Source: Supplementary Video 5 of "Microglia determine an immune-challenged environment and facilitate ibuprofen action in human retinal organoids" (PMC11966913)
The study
The authors grow retinal organoids from human induced pluripotent stem cells, dissociate them into flat cultures, with or without added stem cell-derived microglia, and study how microglia, a viral mimic and anti-inflammatory drugs affect the retinal cells.

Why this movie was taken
It is part of the basic description of spontaneous calcium activity in these cultures, at about week 20. Cells carry the calcium sensor GCaMP6s (grey, brighter when calcium rises), delivered by AAV under the ubiquitous EF1α promoter, so several retinal cell types can be labelled. The drug is tetrodotoxin (TTX, 1 µM), a blocker of voltage-gated sodium channels. By the methods, a 2.5 min baseline is recorded at 12.16 Hz, TTX is applied, and after 5 min of incubation another 2.5 min is recorded. Single panel, live imaging with a 20× objective at 37 °C. Scale bar 10 µm. The printed counter runs from 0 to about 3312; its unit is not stated and it may be a frame number. The moment of TTX addition is not marked in the two frames seen, and whether this culture contains microglia is not stated.

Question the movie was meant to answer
How does spontaneous calcium activity in these cells compare before and after TTX?

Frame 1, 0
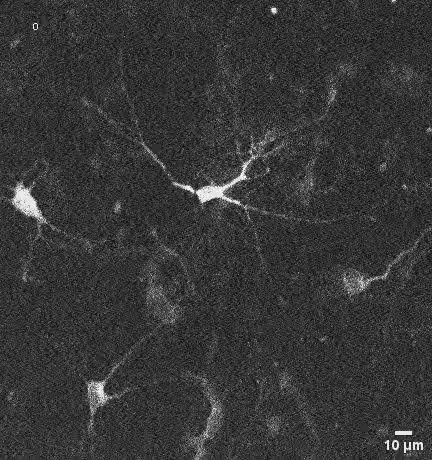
This is a flat network of human retinal cells from dissociated organoids, in which neurons have spread processes across the dish and can fire without light or other stimulation. In spiking retinal neurons, typically ganglion cells and many amacrine cells, sodium channels drive action potentials; the depolarization opens voltage-gated calcium channels, and the incoming calcium brightens GCaMP6s. Photoreceptors and most bipolar cells rely mainly on graded voltage changes, while glia can release calcium from internal stores. TTX therefore separates calcium events that need sodium spikes, in the cell itself or in its inputs, from those that do not.

At the start, presumably in drug-free baseline, the labelled cells are sparse and well differentiated. A multipolar cell with a soma about 15 µm across sends branching neurites some 100 µm outward, a form suggesting a ganglion or amacrine-like neuron, though shape alone cannot settle identity. A second cell has an equally bright soma, whereas a neighbour with one thick visible process and several broader, blurred cells are much dimmer. The brightest two may hold more calcium, but AAV dose, sensor level and focal depth could equally explain the difference. One frame cannot show firing; activity will appear as each cell's rise and decay against its own baseline.

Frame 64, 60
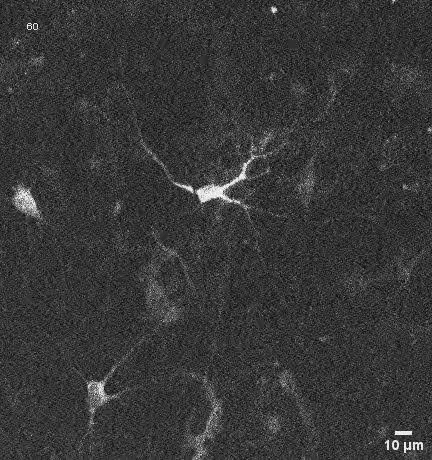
Several neurons are recovering from calcium rises that began before the recording, probably bursts of firing. The cell with the single thick process fades steadily until its soma nearly merges with the background, so its earlier signal was largely elevated calcium rather than resting sensor brightness. The second bright cell loses its neurites from view while its soma dims more modestly, and the multipolar cell's distal branches also fade, though its soma is too bright to judge.

Pumps and exchangers in the plasma membrane and ER are probably clearing the calcium. Thin neurites, with more membrane per volume, should clear faster, but their weak signal would also vanish into noise sooner. If the counter is frames, the decline takes about 5 s, long enough to reflect more than one spike. The broad, blurred cells hold nearly steady, which argues against uniform bleaching. The overlapping declines could reflect shared network input, but no rise was captured to test synchrony.

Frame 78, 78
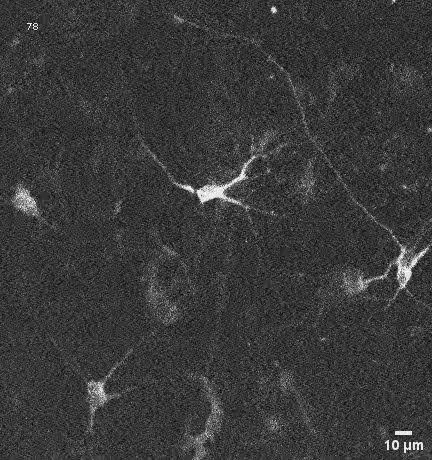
A neuron that was barely above background has fired, probably with one spike or a short burst. By clock 66 calcium has risen in its soma, thick process and a thin, axon-like neurite about 200 µm long. If the counter is frames, the whole cell filled within about 0.5 s, too fast for calcium diffusion or a typical store-release wave. An action potential opening calcium channels along the membrane fits better, making this a candidate TTX-sensitive event.

The single-process cell, about 30 µm away, fires next. Its process is faint at 72, and soma and process are clear at 78, roughly 0.5–1 s behind. This is the cell that was fading from 0 to 60; it was then bright while the long-neurite neuron was dark, so the two are separate although its process runs past the other's soma. A synapse, shared drive or coincidence could give this order.

The multipolar cell and the neuron across the culture show no matching rise, and some neurites keep fading. These first captured onsets are therefore local, giving no support for network-wide synchrony.

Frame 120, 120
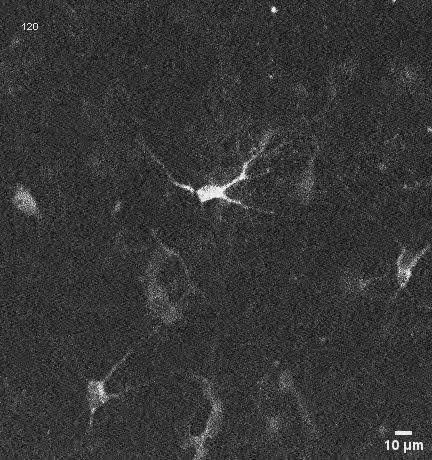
The long-neurite neuron is now returning toward rest: calcium entry has stopped and clearance dominates, with no second rise to suggest renewed firing. Its axon-like neurite is still traceable at 84, fades from the far end by 96, is reduced to a proximal stretch by 108 and is almost lost by 120, while the soma and thick process stay above background. Thin distal neurites probably clear calcium faster, but being dimmest they also reach the noise first, so this need not be a retreating wave. If the counter is frames, the neurite recovers in about 3 s and the soma falls halfway in about 4–5 s; slow GCaMP6s unbinding stretches both, so this still fits a few spikes.

The single-process cell stays bright until about 90, then fades too, and faster: its soma falls halfway in about 2 s. It probably took in less calcium or clears it more quickly.

The multipolar neuron and the one across the culture show no new onset, so activity remained confined to these two neighbours.

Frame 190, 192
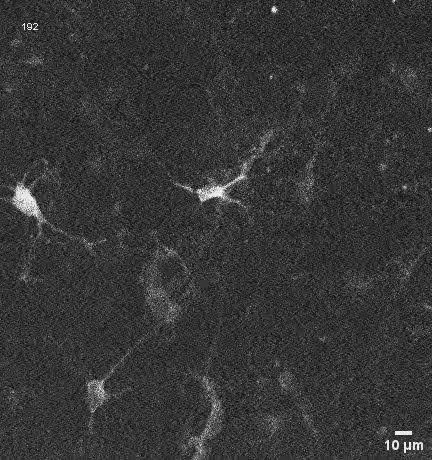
Two neurons have calcium events at different times, so the network is active but not firing as one. The single-process cell fires again between 132 and 144, soma and process together, and fades after 156, while the long-neurite neuron beside it only keeps declining. It can therefore fire without a new event in that neighbour. A short neurite just beyond the pair also brightens from about 126, probably from a cell lying mostly outside the view.

On the opposite side of the culture, the second bright neuron of the opening, whose soma had dimmed and whose neurites had vanished, fires between 168 and 180. Soma and several neurites, some 35–45 µm long, rise together (within about 1 s if the counter is frames) and are still high at 192, fitting spikes opening calcium channels throughout the cell. Its neurites had been present all along, merely too low in calcium to see.

The multipolar neuron does not join: its distal branches fade and its soma dims, probably still clearing its earlier load.

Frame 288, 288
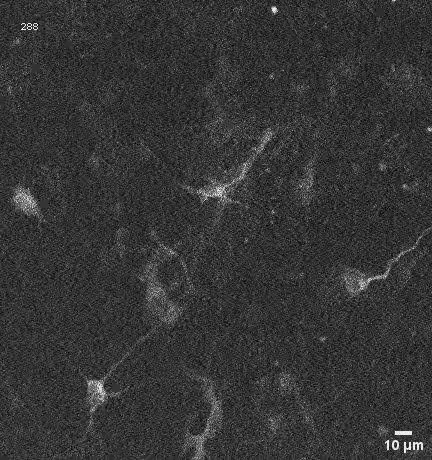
The network keeps firing one cell at a time: as one neuron clears its calcium, another fires. In the neuron that fired near 180, calcium clearance now dominates. Its fine branches fade through 204–222 and are mostly lost by 240, while the larger soma dims more gradually, falling halfway in about 5 s if the counter is frames, and is still visible at 288 with no sign of renewed firing.

Between 276 and 288 the single-process cell fires again. Its previous events were near 78 and 138, so its intervals are irregular, roughly 5 and then 12 s if frames. The process is brighter than most of the soma, as expected if spikes drive calcium through the membrane, since a narrow process fills faster. The long-neurite neuron beside it stays dark, so the single-process cell is active here without it.

The multipolar soma dims further without an onset, suggesting slow recovery or some bleaching, though the broad cells stay nearly steady.

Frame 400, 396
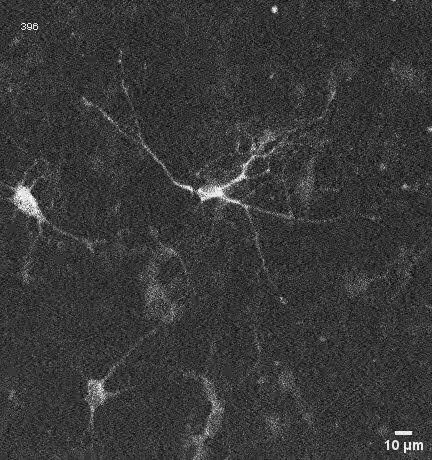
Two neurons about 110 µm apart now fire within the same short window, the first sign of possible coordination in this culture. Between 384 and 396 (about 1 s if the counter is frames), calcium rises through the multipolar cell's soma and its branches, some reaching about 100 µm. The neuron that fired near 180 also brightens again, in its soma and neurites. Spikes invading both arbors and opening calcium channels would fit. Both begin to rise at about 390, within half a second of each other, so the order of onset is unresolved. Direct coupling, shared input or chance could explain the overlap; one coincidence cannot decide.

The other active neurons do not join. The single-process cell has faded almost to background by 342, fires again near 354 and is recovering when the pair fires. Its intervals are irregular, roughly 5, 12 and 6 s if frames, which argues against a fixed rhythm.

The multipolar cell's strong response shows its sensor still works, so its earlier dimming was probably mostly calcium recovery rather than bleaching.

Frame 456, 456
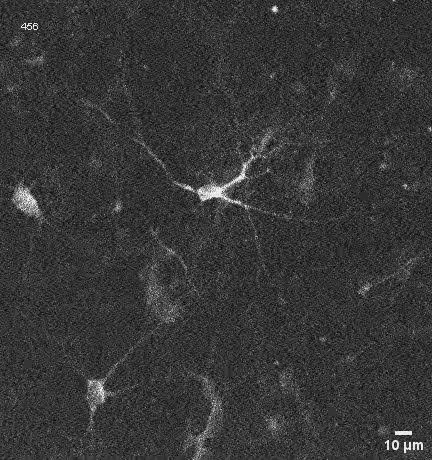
The two neurons that fired together recover at different rates, so their overlap did not carry into a shared decline. In the neuron that fired near 180, most neurites are lost by 438 while the soma stays bright. The multipolar cell keeps calcium in its long branches through 444, and by 456 they are dimmer and broken in places. It may have fired a longer burst, taken in more calcium or cleared it more slowly; its brighter branches would also outlast the noise.

Activity has meanwhile moved elsewhere. By 444 a neurite about 40 µm long brightens, with a compact swelling at its end lying against the single-process soma, which itself stays dark. It follows a different path from that cell's own process, so it probably belongs to another cell and ends there, perhaps as a synaptic terminal. A thin neurite beside a broad cell rises modestly by 408, and an isolated spot appears by 438, perhaps a varicosity or a neurite crossing the focal plane. Neither of the paired neurons re-fires, so coordination remains a single coincidence.

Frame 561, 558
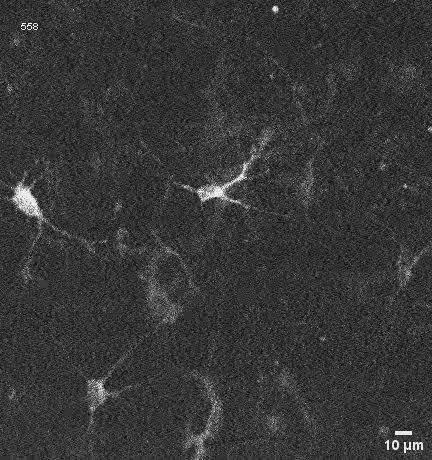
The single-process cell fires at about 462, shortly after the swelling beside it lit up near 444. If the counter is frames the lag is about 1.5 s, and by 474 its own process runs next to the still-lit neurite that ends there. Synaptic drive from that ending is possible, but one pairing cannot show it.

Calcium entry then nearly coincides in two other neurons. Near 552 the neuron that fired at 180 and 396 fires a third time: its soma brightens sharply and its neurites reappear. The long-neurite neuron, some 220 µm away, begins to rise by 558 in soma and process, with faint stretches of its axon. The multipolar cell keeps clearing calcium without joining, which weakens direct coupling as the reason for its overlap at 396. Chance or shared input remains possible.

Beside a broad cell, a hooked neurite brightens gradually from about 490–510 to a peak near 558, slower than the spike-like events, and a diffuse area beside the multipolar arbor rises in a similar slow way. This could be graded entry or store release, perhaps in glia. It precedes the nearby neuron's firing, so that firing did not trigger it.

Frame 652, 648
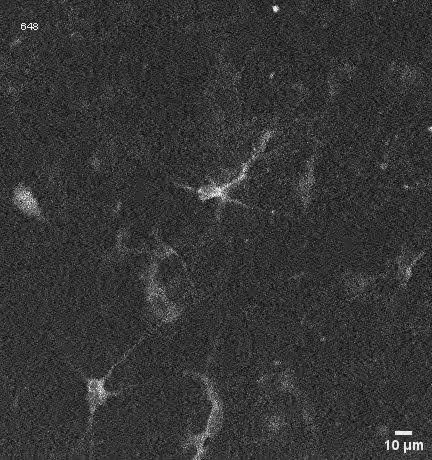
Calcium activity passes between neighbours in sequence. The long-neurite neuron, only beginning to rise at 558, is fully lit by 564: soma, process and its roughly 200 µm axon-like neurite fill, fitting a burst of spikes. The neurite starts to fade by 588 and is mostly gone by 606. The swelling beside the single-process cell brightens again by 576, and that cell's soma and process follow between 594 and 600, while the first soma is already dimming.

If the counter is frames, the single-process cell fires about 3 s after the long-neurite neuron and 2 s after the swelling, longer than the lags at 66–78 and 444–462. It has also fired with neither leading it, near 138, 282 and 354, so a fixed, fast synapse or gap junction is unlikely to explain it; delayed excitation or independent firing could.

The neuron across the culture, which fired just before, loses its neurites and its soma dims. By 648 both neighbours are near rest, and the multipolar cell has not re-fired.

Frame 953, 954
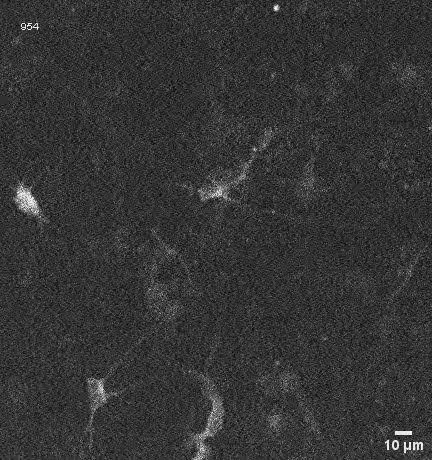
The neuron that fired near 180, 396 and 552 is now the most active cell, with three more calcium events near 744, 834 and 930. In the first, its soma brightens sharply and its neurites reappear; they are lost by 804 as calcium clears. The second is weaker, and the third, leaving a bright soma and proximal stub at 954, is smaller again. If the counter is frames, its intervals are irregular, roughly 7–18 s, arguing against a fixed pacemaker. Events shrink when they follow closely, before the soma has recovered, which may reflect a partly filled sensor or weaker bursts.

The single-process cell also fires, near 816, and is still raised at 852, while the long-neurite neuron stays dark throughout. This again shows it can be active alone, and its overlap with the neuron across the culture may be chance.

The multipolar cell shows no re-firing and keeps fading. The broad cells now dim too, so bleaching or slight focus drift contributes more than I allowed earlier. Continued firing fits a drug-free baseline.

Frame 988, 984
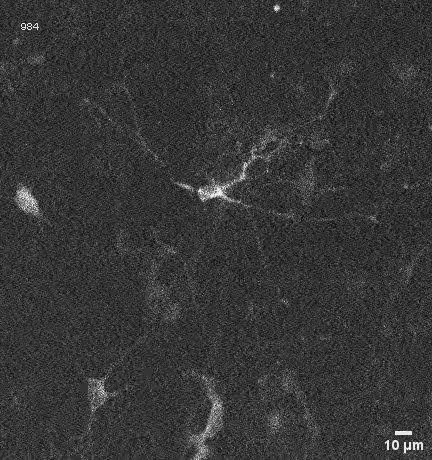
The multipolar neuron fires again, its first clear event since 396. Through 972 its soma and thick proximal process hold nearly steady; by 984 calcium has risen across the arbor, in the soma, the forked branches on one side and long neurites reaching roughly 90–100 µm out. If the counter is frames, this takes about 1 s or less. Far tips appearing along with the soma fit spikes invading the arbor and opening calcium channels locally, rather than calcium diffusing outward. The thin branches stand out crisply while other cells do not sharpen, so refocusing is an unlikely cause.

The gap since 396 is about 48 s if frames, though brief events may have been missed, so this cell seems to fire less often than its neighbour. That neighbour, its partner at 396, is dimming as the multipolar cell rises. They do not share an onset this time, weakening tight coupling further. The strong response also shows that the multipolar cell's gradual fading had not exhausted its sensor.

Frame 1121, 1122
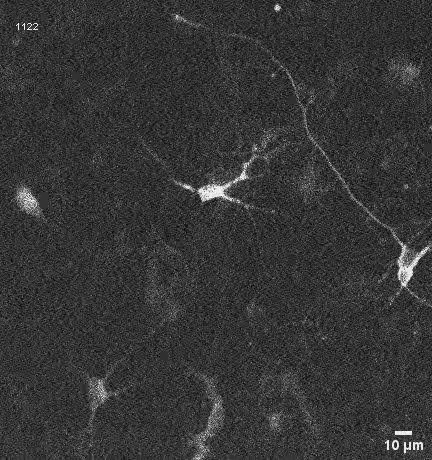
The neurons keep firing in turn: as the multipolar cell recovers, the neuron across the culture fires, then the long-neurite neuron. The multipolar arbor is strongest around 1008, then loses its far branches through 1056–1098, while its larger soma stays bright. Near 1056 the neuron across the culture brightens again with its neurites, and these are lost by 1098.

The long-neurite neuron, at background until 1110, is fully lit by 1122, along its axon-like neurite of roughly 200 µm, whose far end rises in the same step as the soma. If the counter is frames, this took about 1 s, too fast for calcium to diffuse that far, so a spike travelling along the neurite and opening calcium channels fits. Its soma rim outshines the interior, as expected from membrane entry or from GCaMP6s excluded from the nucleus. Finer neurites appear too, and the long, smooth one suggests a ganglion-like cell without proving it.

About 120 µm from it, a broad, blurred body brightens more slowly from about 1080, over 2 s or more and without neurites, perhaps a glial store release. These staggered onsets again argue against network-wide synchrony.

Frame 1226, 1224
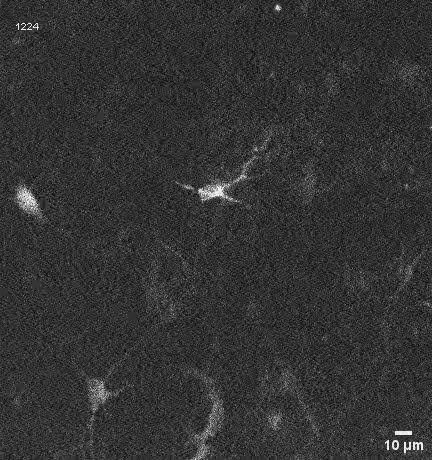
The two adjacent neurons fire in sequence again, the long-neurite cell first and the single-process cell second. At 1122 the single-process cell is still dark while the first is lit along its whole arbor. By 1140 its soma and process are bright, about 1.5 s later if the counter is frames, and its dim centre is probably a nucleus without GCaMP6s.

All three events seen in the long-neurite neuron have now been followed by one in its neighbour within about 3 s, making an excitatory link or shared drive more plausible. The single-process cell also fires often without it, so it does not depend on this input, and three pairings with varying lags could still be chance. The axon-like neurite fades by 1170, and both somata are near background at 1224 as calcium clears.

By 1206 the neuron across the culture has fired again, its soma bright and a thin neurite visible for at least 35 µm. The broad, blurred body stays raised until about 1180 and then fades, far slower than the spike-like events. The multipolar cell only keeps recovering, so firing still rotates between cells.

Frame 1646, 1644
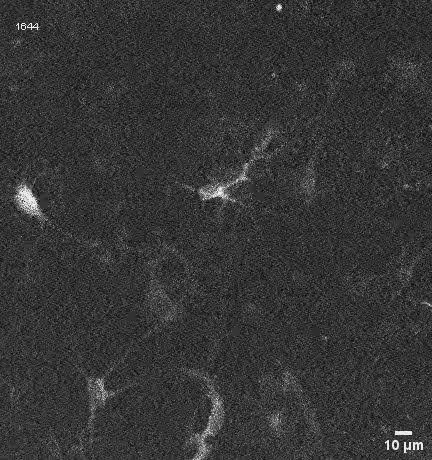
The network is still firing cell by cell, which fits continued drug-free baseline. If the two recordings fill equal halves of the counter, TTX falls near 1656, so this may be close to the last untreated activity.

The multipolar neuron decays to its dimmest by about 1400, then at 1422 calcium fills its whole arbor again, about 100 µm out, probably through spikes invading the branches. This comes about 36 s after its last event, if frames. The far tips are largely lost by 1506. A slight sharpening of cells across the field near 1524 helps keep its nearer branches visible through 1572, so this is not evidence of further firing.

The single-process cell fires near 1266, 1428 and 1464, the second about 0.5 s after the multipolar cell, while the long-neurite neuron stays silent. Near 1320 the neurite and swelling beside the single-process soma light up alone, with no response in that cell, so this ending does not always drive it.

The neuron across the culture fires near 1314, 1482 and 1620, and its neurite is still traceable for about 45 µm at 1644. It is dim when the multipolar cell rises, again arguing against tight coupling.

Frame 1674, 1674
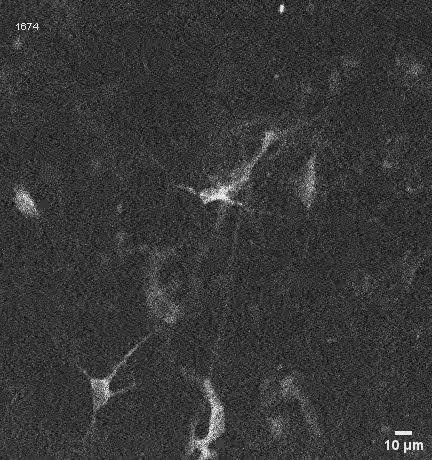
The culture has probably crossed from drug-free baseline into the TTX recording between 1668 and 1674, slightly later than the 1656 I estimated. Within that one step, cells across the whole culture change position, sharpness and apparent outline together, after holding steady since 1644. No calcium event does that; a cut across the minutes of TTX application and incubation, with slight movement and refocusing, fits. So the newly crisp neurites of the small three-branched cell and the brighter spindle-shaped cell are not evidence of firing. The altered outline of the hooked cell could be a new focal plane or real remodelling during the gap.

In the last baseline stretch, the neuron across the culture was clearing calcium: its neurite was lost while its soma stayed bright. At 1674 that soma is dimmer, without visible neurites, as expected if spikes are blocked, but one refocused frame cannot show this. The multipolar soma remains bright, which may simply be resting sensor signal. The test is whether arbor-filling events still occur from here.

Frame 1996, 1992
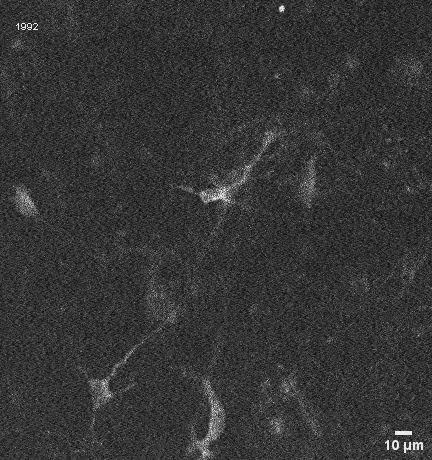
The spike-like calcium events have stopped, as expected if TTX is blocking sodium channels, so spikes no longer open calcium channels along the neurites. The neuron across the culture, which fired every 7–18 s in baseline if the counter is frames, keeps a visible soma but never regains its neurites in about 26 s. The multipolar cell never refills its far branches, and the long-neurite and single-process cells show no onset; the first two of these were sometimes quiet for longer in baseline.

Most cells dim together until about 1840, so bleaching or focus settling is likelier than recovery from an event. The multipolar cell's short branch falls faster, over about 5 s, so some calcium clearing there is possible. TTX has not removed the signal: GCaMP6s still reports resting calcium, and the three-branched cell holds its neurites visible throughout.

One change does not need sodium spikes: the broad, blurred body that rose slowly near 1100 does so again at about 1760–1820, without neurites. Its roughly 5 s course fits store release or graded entry, perhaps in a glial cell.

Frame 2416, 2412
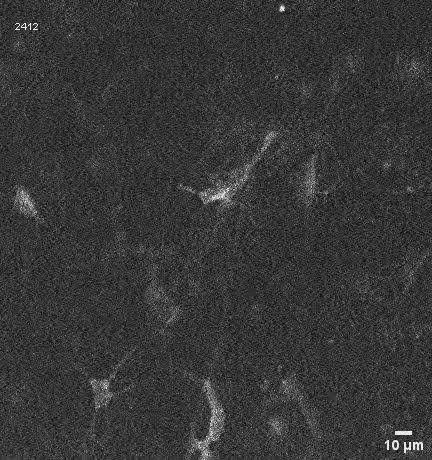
Spike-like activity stays silent, while two places show candidate calcium signals that do not need sodium spikes. No arbor fills. If the counter is frames, the silence since 1674 is now about 61 s, longer than any baseline gap of the four active neurons (at most about 48 s), so chance quiet is a weaker explanation and sodium-channel block a stronger one.

The broad, blurred body rises once more, strongly, at about 2124–2180, again as a slow event without neurites. Beside the spindle-shaped cell, a bent neurite about 15–20 µm long brightens from about 2184 to a peak near 2226, fades by about 2360, then rises again, more weakly, at 2388 and is still partly visible at 2412. The adjacent soma barely changes, so the calcium rise is local, perhaps through graded channel opening or store release; a neurite shifting through focus would look similar.

The three-branched cell's long neurite loses about half its signal between 2060 and 2110 and stays lower, while its soma is steady. Local calcium clearance or a small tilt of that neurite out of focus could explain it; general bleaching could not.

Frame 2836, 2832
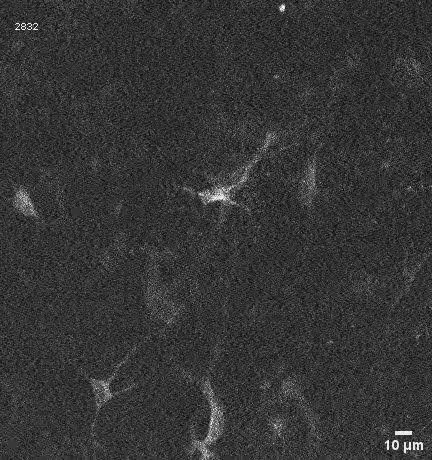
Spike-like calcium activity remains absent, the expected result if TTX keeps sodium channels blocked. No arbor fills in any previously active cell. If the counter is frames, the quiet since 1674 now spans about 95 s, about twice the longest baseline gap of any of the four active neurons. The neuron across the culture and the single-process cell each fired eleven times in a similar span before.

The multipolar cell keeps its bright soma and thick process, so it still holds sensor and reports calcium at rest. Its soma brightens slightly, by less than a tenth, between about 2680 and 2740, and stays there without far branches joining. Small graded calcium entry could do this, but a focus change could too.

The bent neurite beside the spindle-shaped cell sinks back by about 2500 and stays hidden. The three-branched cell's long neurite remains traceable but does not regain the signal it lost around 2060–2110, and its soma is nearly steady.

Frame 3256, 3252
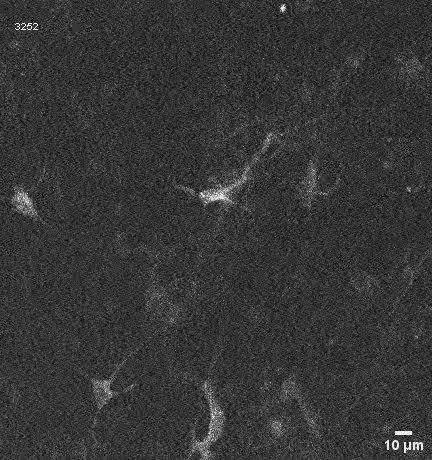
Spike-like events stay absent to near the end of the recording, while the same small neurite shows its local signal a third time. Beside the spindle-shaped cell, the bent neurite that rose near 2184 and 2388 is hidden through most of this interval, then brightens within about 1 s (if the counter is frames) between 3156 and 3168 over about 15–20 µm and persists at 3252. The adjacent soma does not brighten with it. Recurrence in one place with a quick onset and slow decline strengthens the case for a TTX-resistant calcium rise, perhaps from graded channel opening or store release, though local movement through focus could still mimic it. The broad, blurred body shows another slow rise near 2900–2960, weaker than before.

From about 3222 the neuron across the culture shows a faint, short neurite beside its soma. Its soma rises only about 5% and the multipolar soma also brightens slightly, so slight refocusing is as likely as weak calcium entry.

No arbor fills, and if the counter is frames the silence since 1674 is about 130 s. Sustained sodium-channel block, with resting calcium signal preserved, remains the best reading; without washout, rundown cannot be excluded.

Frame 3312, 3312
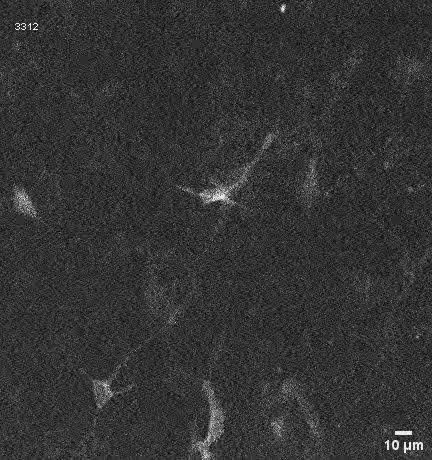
The spike-like calcium events stay absent to the end, so the silence since 1674 lasts about 135 s if the counter is frames, about as long as the baseline before it. No arbor fills in this last stretch.

The small local signal beside the spindle-shaped cell is declining: its bent neurite dims after 3252, is clearest as a spot near 3282, and is a faint stub by 3312, still slightly above its hidden level. The multipolar cell's thick process and the three-branched cell's long neurite stay visible meanwhile, so whole-field focus drift is a weaker explanation and local calcium clearance a stronger one, though that neurite alone could have moved. The neuron across the culture keeps its short neurite faintly visible to about 3300 while its soma hardly changes, with no abrupt rise, so it gives no evidence of returning spikes.

Overall, frequent, mostly unsynchronised arbor-wide events before TTX give way to resting signal and a few slow or local rises, as expected if most baseline activity depended on sodium-channel spikes. Without washout or a vehicle control, this movie alone cannot exclude rundown.

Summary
Neurons in this flat human retinal culture fire spontaneously, probably through sodium spikes that open calcium channels along the membrane, so calcium entering GCaMP6s-labelled cells lights soma and neurites almost together. Pumps and exchangers then probably clear it over seconds. If the counter is frames (12.16 Hz), several cells start at 0 still clearing earlier calcium. The neuron across the culture and the single-process cell are the most active, with eleven onsets each (180 to 1620 and 78 to 1464). The multipolar cell fires near 396, 984 and 1422, and the long-neurite neuron near 66, 564 and 1122. Onsets are irregular and mostly staggered; overlaps involve changing pairs, so the network is not firing as one. Between 1668 and 1674 cells shift and refocus together, probably the cut to the TTX recording. From then to 3312 (about 135 s) no arbor fills, while several somata keep resting signal, one short neurite brightens three times and one blurred body rises slowly.

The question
Before the probable TTX cut, four neurons show repeated, mostly unsynchronised calcium events filling soma and neurites, 28 onsets in about 137 s if the counter is frames; afterwards none is seen in about 135 s. Onsets at 66–78, 180, 396, 984, 1122 and 1422 show the first state; 1674–3312 shows the second, and its length far exceeds the longest baseline gap (about 48 s). Resting GCaMP6s signal persists, so the labelled neurons were not simply lost.

The movie answers the comparison clearly for these few cells, but the cause only partly. Sodium-channel block is the likeliest explanation. The study's untreated cultures (Supplementary Videos 4a and 4b) stay about equally active through the same counter length, which makes rundown from imaging alone less likely. TTX addition is unmarked, focus changed at the cut, and there is no washout or vehicle control in this field.

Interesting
All three events of the long-neurite neuron are followed by one in the single-process cell beside it (66–78, 564–600, 1122–1140), with lags of about 1–3 s, yet that cell also fires often without it. A second neurite, with a swelling against the same soma, lights just before it twice (444–462, 576–600) but alone near 1320. These could be unreliable excitatory links, shared drive or chance. Confidence is low to moderate. Paired patch recording, with glutamate-receptor or gap-junction blockers, would test it.

Some slow or local signals survive TTX. A bent neurite beside the spindle-shaped cell brightens near 2184, 2388 and 3162 while the soma barely changes, and a blurred body that rose slowly near 1100 rises again near 1760, 2130 and, weakly, 2900. These could be graded calcium entry or store release, perhaps glial for the blurred body. Confidence that they are calcium is moderate for the body and low to moderate for the neurite, because movement through focus could mimic it. Volumetric imaging with calcium-channel blockers or store depletion would separate these.

The three-branched and hooked cells show no clear arbor-wide event in either condition, although GCaMP6s labels them. They may be non-spiking neurons, glia or merely quiet neurons. Confidence in their inactivity is moderate, in identity low. High-potassium or glutamate stimulation, then staining of the same cells for retinal markers, would tell.

